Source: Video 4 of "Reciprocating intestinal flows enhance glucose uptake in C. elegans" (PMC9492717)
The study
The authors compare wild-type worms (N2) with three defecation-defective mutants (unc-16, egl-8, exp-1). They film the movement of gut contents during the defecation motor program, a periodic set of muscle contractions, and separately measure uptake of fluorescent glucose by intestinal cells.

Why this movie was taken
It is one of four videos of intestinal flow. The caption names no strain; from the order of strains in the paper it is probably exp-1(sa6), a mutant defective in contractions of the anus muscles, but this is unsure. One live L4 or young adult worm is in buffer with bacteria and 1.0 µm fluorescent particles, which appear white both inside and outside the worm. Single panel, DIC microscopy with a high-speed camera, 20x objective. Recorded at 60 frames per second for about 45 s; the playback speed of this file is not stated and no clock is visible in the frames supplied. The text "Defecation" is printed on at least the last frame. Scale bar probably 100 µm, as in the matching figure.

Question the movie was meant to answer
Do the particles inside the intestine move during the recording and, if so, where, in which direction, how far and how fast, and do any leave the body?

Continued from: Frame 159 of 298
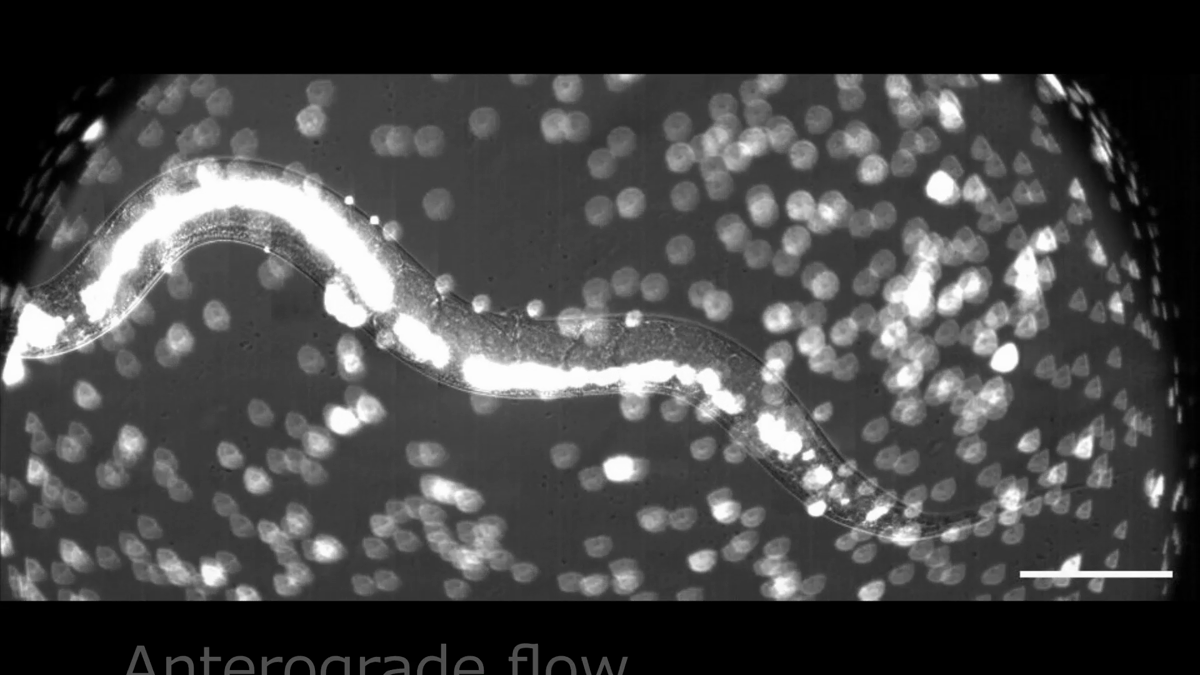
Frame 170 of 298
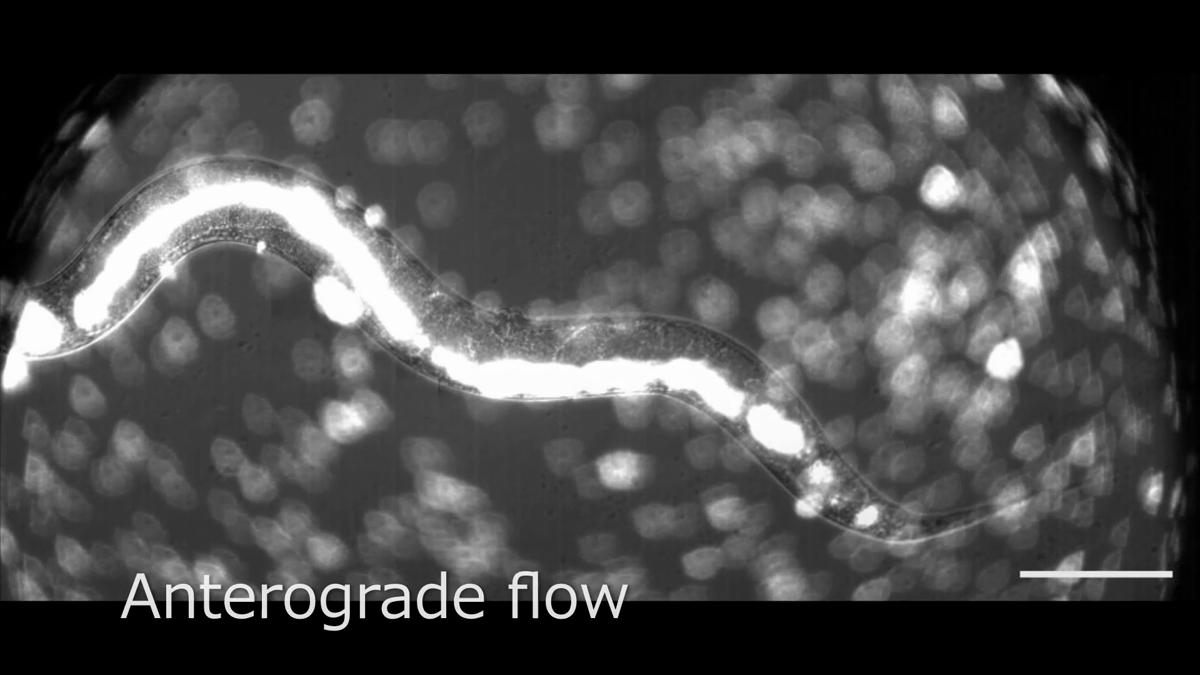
Flow has now reversed: the anterior intestine is passing its retained load tailward into the mid-body. The rear edge of the anterior mass advances roughly 35 µm tailward, and the short slug behind it travels about 20 µm the same way before joining the mid-body column. Most of this happens in the first half of the interval, then slows. The body creeps only a few micrometres headward, so locomotion cannot carry the contents this way, and coordinated displacement of distinct slugs is more than a focus effect.

The mid-body column thickens, as expected if it receives this material, although blur may add to its width. Its rear and the posterior clumps barely move tailward, so the flow is filling the mid-body rather than reaching the anus, and no particles leave.

The front of the anterior mass stays behind the pharynx, so the reservoir is shedding from its rear. Elastic recoil as posterior pressure falls is plausible, as is anterior body-wall squeezing, but neither contraction nor relaxation is visible.

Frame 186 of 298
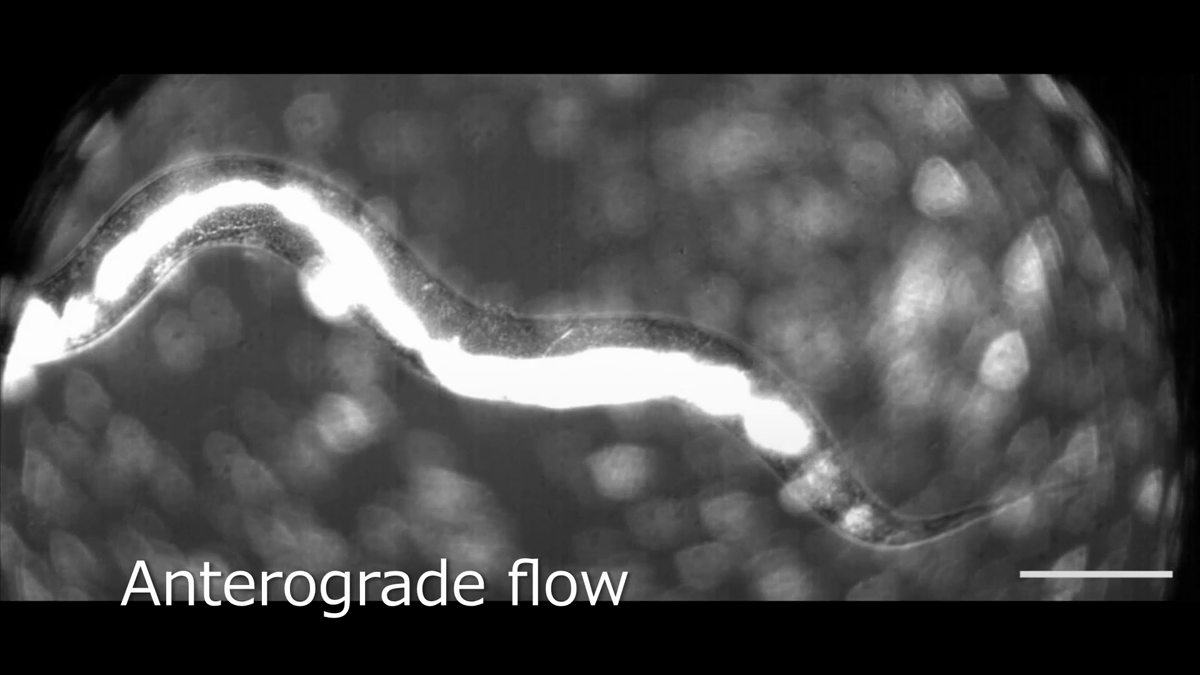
Anterograde flow continues to fill the mid-body intestine, but retained food is piling up there instead of passing to the anus. Early on, a slug at the rear of the mid-body column shifts about 15–20 µm tailward, opening a gap behind it, and stalls against a blob that stays in place. Food from the anterior intestine then closes the gap, and by the end the column is nearly continuous. The body creeps only a few micrometres headward, so this is flow within the lumen.

The mid-body column also widens, consistent with the lumen distending, although increasing blur exaggerates this. Late on, the front of the anterior mass appears to thin and pull back slightly, perhaps the first draining there, but focus is uncertain.

Beyond the blob, posterior clumps do not advance and no particles leave. The posterior gut probably resists inflow because the anus remains closed, as expected for *exp-1*, while the compliant mid-body takes up the volume. No driving contraction is visible.

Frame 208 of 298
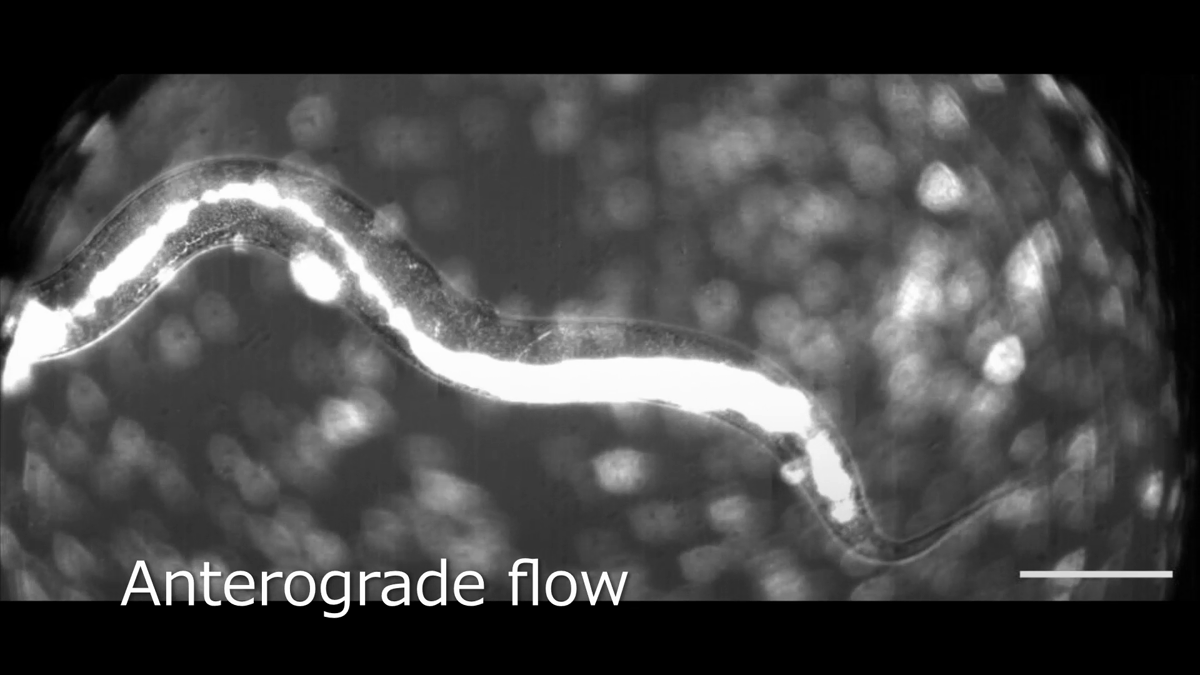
Anterograde flow has broken through to the posterior intestine, so the anterior intestine is emptying as retained food moves toward the tail. The anterior column thins to about half its width and becomes beaded, while its front stays near the pharynx; the slight pull-back I suggested earlier was probably focus. Food streams quickly around the anterior bend. The mid-body column looks widest at mid-interval, but blur peaks then too, so the lumen's swelling and later narrowing cannot be judged from width alone. The stalling point gives way early in the interval: a separate bolus appears beyond it, lengthens and joins the posterior clumps.

The dense load ends roughly 50 µm further tailward although the body creeps about 10 µm headward, so this is luminal flow, though some posterior material was already there.

The anterior draining began before the late sharpening of focus that exaggerates it. My earlier note blamed a closed anus for the stall; a local constriction, such as collapsed lumen, now fits better, perhaps opening once mid-body pressure rose. The column still stops short of the anus and no particles leave, consistent with failed expulsion in *exp-1*. The tail bends more sharply, but no distinct contraction is evident.

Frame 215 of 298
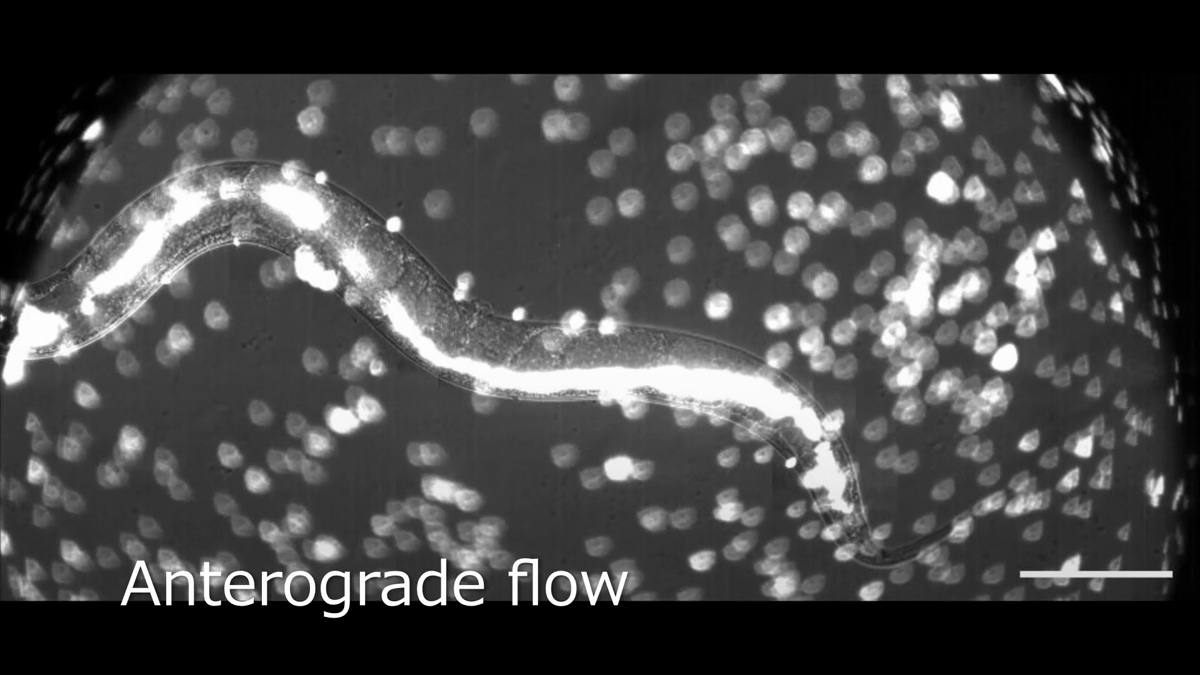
The anterior intestine keeps draining tailward, and the column feeding the mid-body now breaks into separate slugs. Constrictions in the beaded column first travel tailward. A broader slug then reaches the anterior bend, with a small cluster of particles behind it and a widening gap ahead of the mid-body column. Over the last part of the interval, the slug and cluster shift roughly 5–10 µm tailward while cuticle-bound particles stay nearly still, so this is luminal flow rather than locomotion.

The lumen probably narrows where fluid leaves faster than the anterior reservoir can replace it, much as happened during the headward phase. A strong refocusing exaggerates the gaps and the apparent thinning of the mid-body column, so the volume lost there cannot be judged.

The posterior clumps become sharper and grainier but barely advance, and no particles leave. Food is therefore still being redistributed within the gut, with no visible anal opening or distinct contraction.

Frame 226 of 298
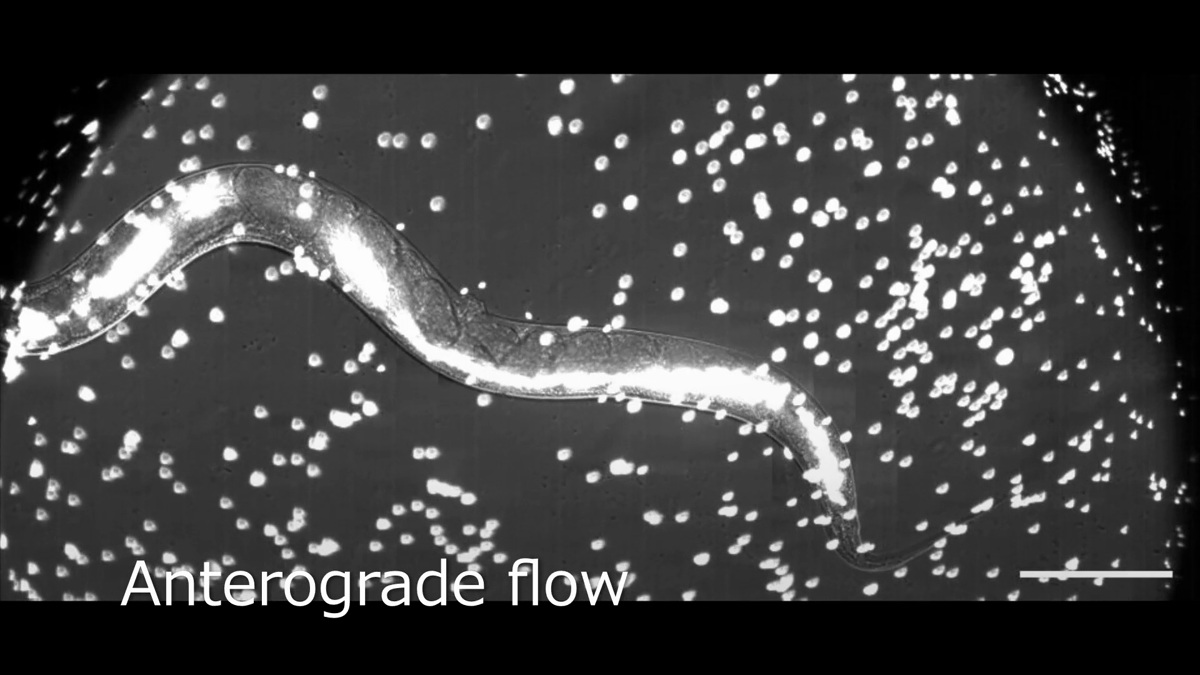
Anterograde flow continues around the anterior bend, though more slowly than just before, and sweeps the detached slug of retained food along until it catches the small particle cluster and merges into the front of the mid-body column. Its headward edge moves steadily, roughly 50 µm tailward, while cuticle-bound particles stay within a few micrometres, so this is luminal flow. The slug stretches as it joins.

The anterior mass barely follows. The small link behind it disappears and a gap of about 60–70 µm opens, where the lumen holds few particles and is probably narrowed. Recoil of the anterior reservoir alone therefore explains this less well: either particle-poor fluid still passes the narrowing, or the wall closes behind the slug and pushes it on. Local body-wall squeezing is possible, but none is visible. With little food now leaving the reservoir, the flow may be losing its supply.

Farther back, the column and tail clumps look thinner and grainier, mostly through sharper focus, with no clear advance. No particles leave the anus, so incoming food still has no visible exit.

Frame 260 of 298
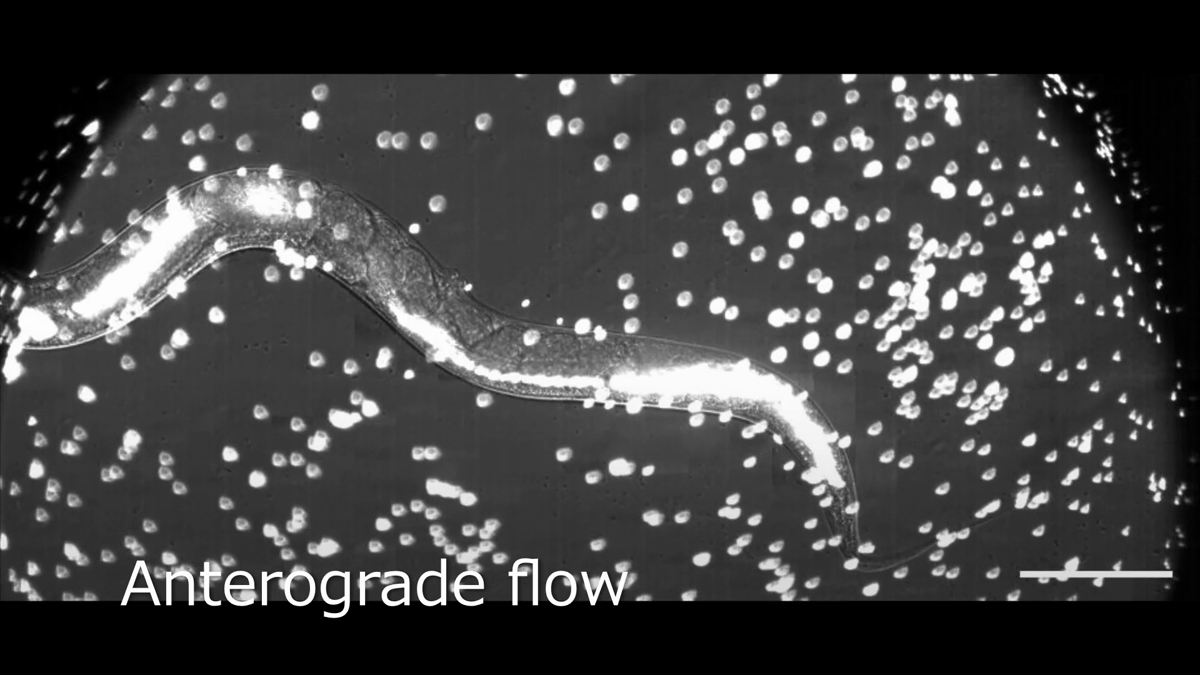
Anterograde flow pauses and then resumes, packing the retained food into the posterior intestine. The front of the mid-body column slows to a halt by about the first third of the interval, and the whole gut's contents lie nearly still against the body. In about the last ten frames, flow restarts in the anterior gut and mid-body together. The front withdraws roughly 60 µm tailward in all, while the body creeps about 10–15 µm headward. The mid-body column behind it thins to a narrow trail. Farther back, a dense load fills the earlier gap and widens abruptly, as expected if food arrives but cannot leave.

The anterior reservoir is feeding the flow again: late on, a diffuse slug leaves its rear and travels about 50 µm tailward around the bend. The narrowing behind the first slug therefore did not shut off supply. A pause followed by a renewed start is hard to explain by passive recoil alone, so a second push is likely, perhaps from anterior body-wall muscle or the pharynx, though neither is seen acting.

The column still ends short of the anus and no particles visibly leave, consistent with failed expulsion in *exp-1*. No discrete contraction is evident.

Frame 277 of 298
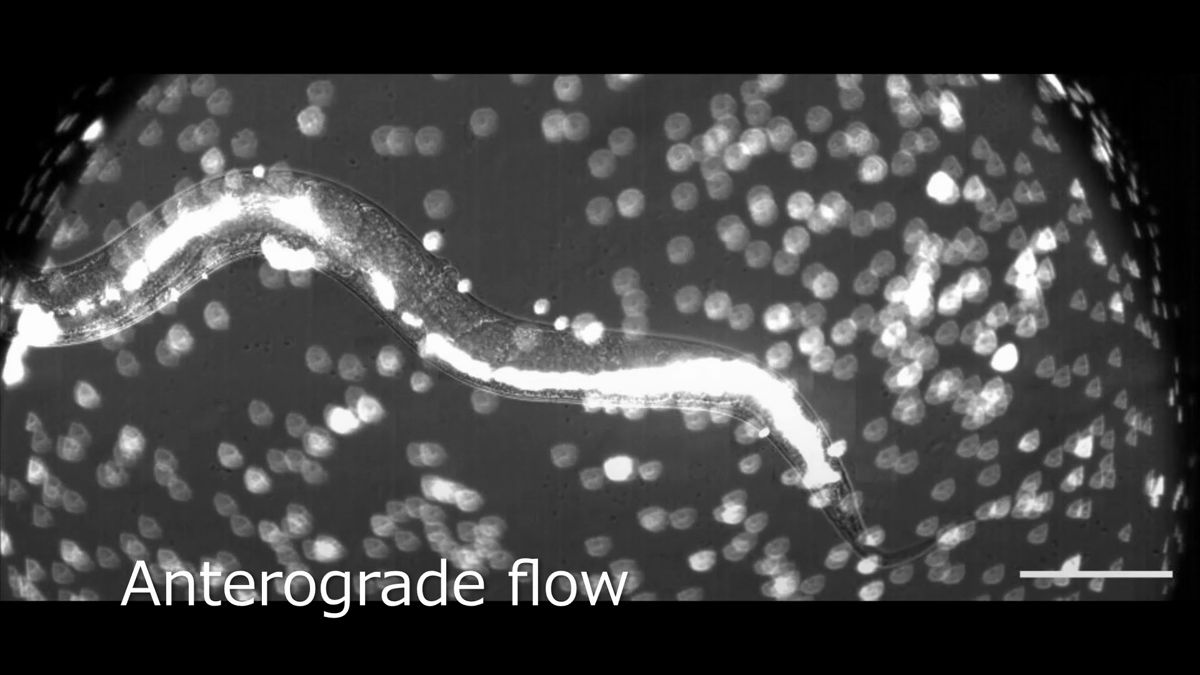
Anterograde flow now mobilises the whole anterior load, including food that had been held just behind the pharynx. In the first half of the interval, the diffuse slug stretches around the bend and splits. Its leading part travels roughly 80–90 µm tailward in all, then slows as it nears the mid-body column, with small beads of food bridging what remains of the gap. The trailing part lingers at the bend, and the anterior mass catches up with it. The front of that mass pulls back about 40 µm, leaving a beaded trail, while cuticle-bound particles barely move.

This is the first clear withdrawal from the pharyngeal end. The anterior lumen probably closes behind the departing load, through recoil or body-wall squeezing, although fluid pumped in by the pharynx could also push it.

The posterior column becomes continuous and broader, partly through blur, but its blunt rear end stays short of the anus. Food therefore accumulates against a probably closed exit, with no particles leaving and no distinct contraction visible.

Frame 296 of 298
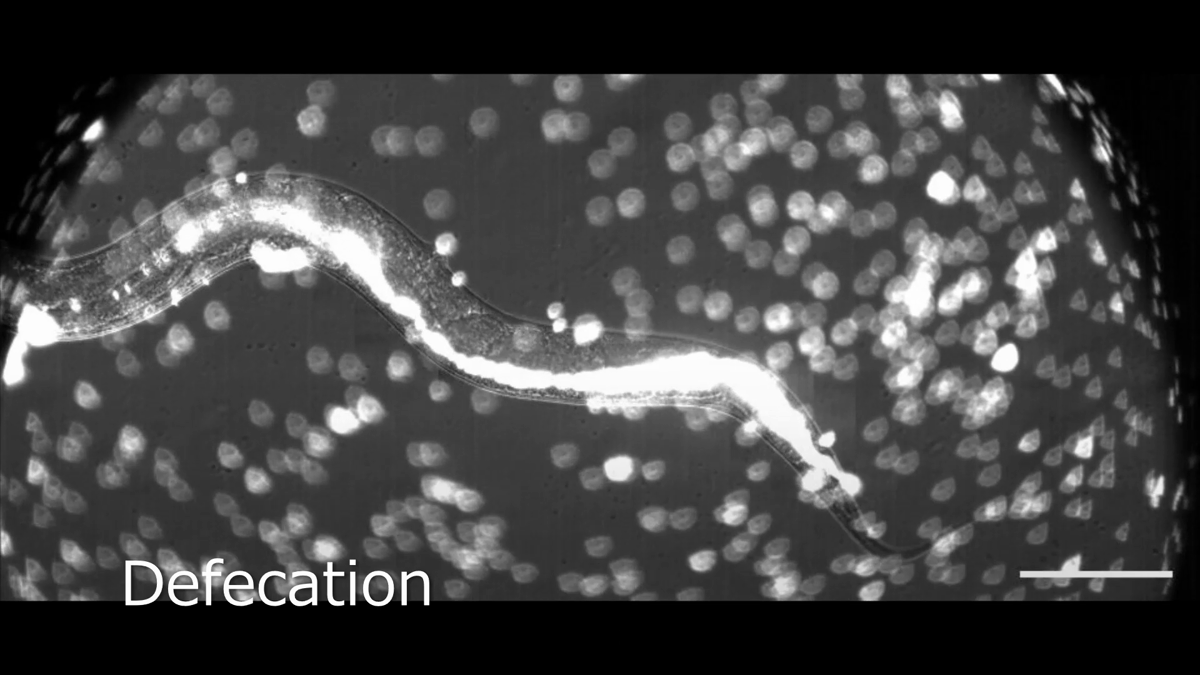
Anterograde flow ends, and food then leaves through the anus, as the on-screen defecation label says. First the anterior load, slug and mid-body column join into one column around the bend. Its front withdraws roughly 50 µm tailward, leaving beads of food trailing behind the pharynx, then slows almost to rest in the last few frames. Cuticle-bound particles near the bend move only a few micrometres, so this is luminal flow.

Expulsion itself is abrupt. In the final three frame steps, the rear of the column draws out into a thread through the narrow rectum, and a bead about 15 µm wide appears outside the body margin, where nothing lay before. It emerges on the vulval side, where the anus should lie, and is joined to the gut contents by the thread, so it is not debris stuck to the cuticle. Nearly all the load remains inside, and the clip stops before the bead detaches.

My earlier notes leaned too heavily on failed expulsion: losing EXP-1 weakens the excitatory GABA signal to the enteric muscles, but constipated defecation mutants are known to expel explosively at times [PMC4388766]. The tail bends slightly differently, so body-wall contraction may help; anal muscle action is not resolved.

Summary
The intestine is a compliant tube with almost no muscle of its own, so pressure differences move its contents between the pharyngeal valve and the anus. Times assume that the 298 frames span the 45 s recording. In this *exp-1(sa6)* worm, food packed in the posterior gut flowed headward from about 2.5 to 20 s (frames 17–130). The flow accelerated and faded smoothly, peaking near frames 60–70; loose slugs merged with the anterior mass, the anterior lumen distended behind the pharynx and the posterior gut emptied. The contents lay still at about 20–21 s, then moved tailward in two surges. In the first (frames 160–230) food piled up in the mid-body, then broke through to the posterior gut by 31 s. After a pause of 1–2 s (frames 236–247), the second surge (frames 250–290) also cleared food from just behind the pharynx. Flow nearly stopped, and in the last three frame steps (to frame 296) a small bead was expelled through the anus. The driver is unresolved: the length from mid-body to tail base shortened by no more than about 5% during the headward phase, so no clear posterior contraction accompanied it.

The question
Yes, the particles move inside the intestine: headward (frames 17–130), then tailward (frames 160–230 and 250–290). Individual slugs shifted about 40–90 µm beyond body movement within single intervals, and the load was redistributed along most of the gut. Speed varied along the gut. The fastest streaks, in the mid-body, reached about 11 µm per frame headward (frames 58–70). Tailward streaks at the anterior bend and anterior gut reached about 8 µm per frame in the first surge and 11 in the second. If playback spans 45 s, these are roughly 70, 55 and 70 µm/s; if the file instead shows consecutive 60 per second frames, it lasts only 5 s and speeds are nine times higher. Some particles do leave: frames 294–296 show a thread through the rectum and a bead about 15 µm wide outside the body. Almost all the load stays inside, whereas the wild-type worm in the companion video expels a much larger bolus that separates from the body.

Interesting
1. Headward flow filled over a third of the clip and the load then rested without marked recoil. In the usual program, posterior contraction and relaxation push contents up and then back down the lumen [PMC4388766], with the anterior contraction peaking about 2.5 s after the posterior one [PMC9120479]. If playback spans 45 s, this worm's cycle is greatly prolonged; if the clip lasts 5 s, it is close to normal. I am confident of the relative durations, not of the clock or the cause. A time stamp, with intestinal and body-wall muscle calcium imaged alongside particle tracking, would settle it.

2. Tailward flow was interrupted twice. Food stalled behind the mid-body (about frames 175–190) before breaking through, and later all flow paused (frames 236–247) before restarting. A collapsed segment with an opening pressure could explain the first; the second suggests a separate push, perhaps anterior body-wall contraction. Confidence is good for both interruptions and low for the mechanisms. Imaging lumen width in a fixed focal plane, with and without muscle paralysis, would separate collapse from active squeezing.

3. Retained food repeatedly split into slugs and remerged, and passed the same gut region in both directions. This could mix the contents and prolong contact with absorptive cells. Splitting is fairly certain, though focus exaggerates the gaps; the benefit is speculative. Tracking two particle colours and fluorescent glucose uptake in the same worms would test it.

